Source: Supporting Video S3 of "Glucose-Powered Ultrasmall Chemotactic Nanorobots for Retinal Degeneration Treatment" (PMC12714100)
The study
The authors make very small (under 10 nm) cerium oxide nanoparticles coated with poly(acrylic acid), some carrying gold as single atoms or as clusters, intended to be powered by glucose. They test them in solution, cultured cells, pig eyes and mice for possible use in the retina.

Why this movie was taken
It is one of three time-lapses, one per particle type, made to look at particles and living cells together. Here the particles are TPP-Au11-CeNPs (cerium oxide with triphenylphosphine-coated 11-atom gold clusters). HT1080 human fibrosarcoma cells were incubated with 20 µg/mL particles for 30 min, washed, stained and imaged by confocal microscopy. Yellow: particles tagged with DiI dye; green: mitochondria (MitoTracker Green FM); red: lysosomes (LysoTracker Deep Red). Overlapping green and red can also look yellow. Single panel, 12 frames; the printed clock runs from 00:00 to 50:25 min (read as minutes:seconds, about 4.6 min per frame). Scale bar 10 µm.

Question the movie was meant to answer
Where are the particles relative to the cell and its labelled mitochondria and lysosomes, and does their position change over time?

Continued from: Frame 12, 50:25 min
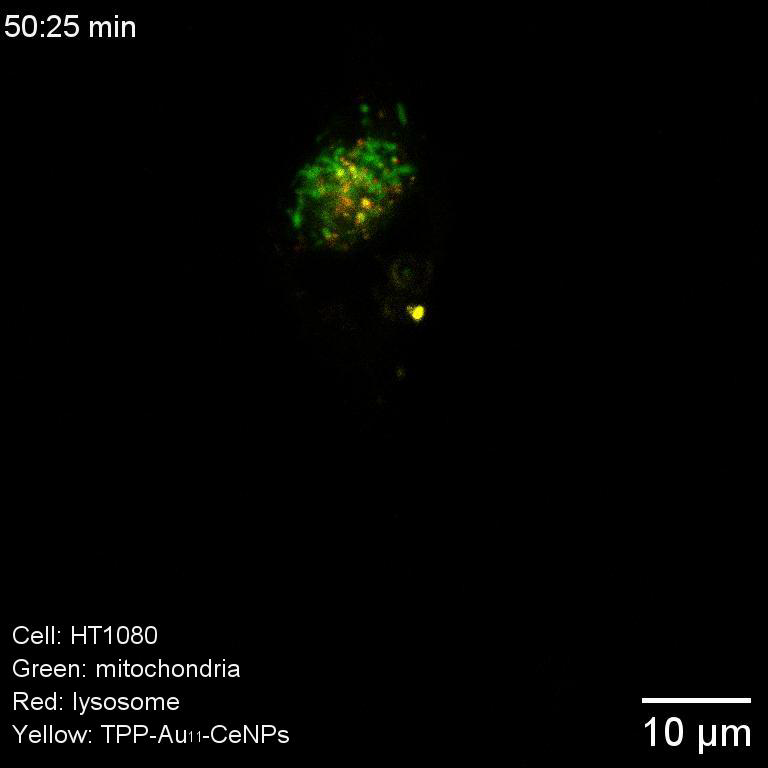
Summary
A HT1080 cell that takes up nanoparticles would usually pass them through endosomes into acidic lysosomes, and reaching mitochondria would probably require escape from that route. Here a very faint diffuse signal outlines one cell, with its mitochondria ahead of a dark region, probably the nucleus, and the main particle cluster at the side margin toward the rear. From 00:00 to 50:25 the mitochondria and the cluster were both displaced about 16 µm, and the rear end about 15 to 16 µm, as in crawling. A very faint patch outside the cell stayed put within about 2 µm, so stage drift is not the main cause. First the rear drew in behind a nearly still front, shortening the cell from about 35 µm to 27 µm by 18:20; then the whole cell advanced; after 36:40 the front extended, with the rear nearly parked, and mitochondria lay in the protrusion by 50:25. The cluster stayed compact, about 5 to 6 µm from the rear for most of the movie, and never joined the network.

Smaller particle spots came and went. Mixed signal among the mitochondria fluctuated without a steady rise, and LysoTracker-dominated signal fell from 41:15. LysoTracker signal also fades in the Au1-CeNP movie, within about 4 min, so dye fading is a likely cause. Particle-LysoTracker pairs outside the network at 41:15 and 45:50 suggest endolysosomal uptake. A dim round body near the cluster changed from a disc about 2 µm wide to a thin ring up to 5.5 µm wide.

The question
This movie answers partly. The brightest particles stay in or on the cell, apart from the mitochondria and without distinct LysoTracker signal, although their saturated core could hide some. Their position relative to the network changes little: the centre-to-centre distance is about 13 µm at 00:00, 16 µm at 13:45, 14 µm at 27:30 and 36:40, and 13 µm at 50:25. Smaller spots do change position, but cannot be tracked at 4.6 min intervals. Some are probably in acidic vesicles (09:10, 41:15, 45:50). Spots among the mitochondria (36:40, 50:25) do not show entry, because combined MitoTracker and LysoTracker signals look the same and depth is unresolved. In SAOS-2 cells, DiI-loaded poly(acrylic acid)-coated ceria also lay apart from mitochondria at 4 h [PMC12908425]. The movie follows one cell without a membrane marker.

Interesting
First, the mitochondria-cluster distance grew, then shrank. The mitochondria moved up behind a held front while the particles rode with the retracting rear, and the rear half later caught up. The shape and distance changes are fairly certain and uniform drift cannot cause them; the force behind them is a guess, but contractility of myosin II under RhoA is a known driver of rear retraction [PMC6863396]. Test with membrane and nuclear markers, fixed fiducials, and a myosin inhibitor. A membrane-impermeant DiI quencher would show whether the cluster sits on the surface.

Second, the round body alternated between small bright discs and wide faint rings (rings at 18:20 to 32:05 and 41:15 to 50:25). A hollow vesicle or bleb with DiI at its membrane, cut at changing levels, would look like this; real swelling may add to it, and a simply defocused clump fits the thin rim less well. Test with z-stacks, dextran uptake and a PIKfyve inhibitor, which enlarges endosomes, plus a free-DiI control for released dye.

Third, mitochondria looked tubular at 13:45, granular at 27:30 and 36:40, and partly rod-shaped at 50:25. This could be reversible fission, perhaps from imaging or particle stress, but my confidence is low because a tilted plane would look similar. Test with fast z-stacks, particle-free and low-light controls, and Drp1 inhibition.

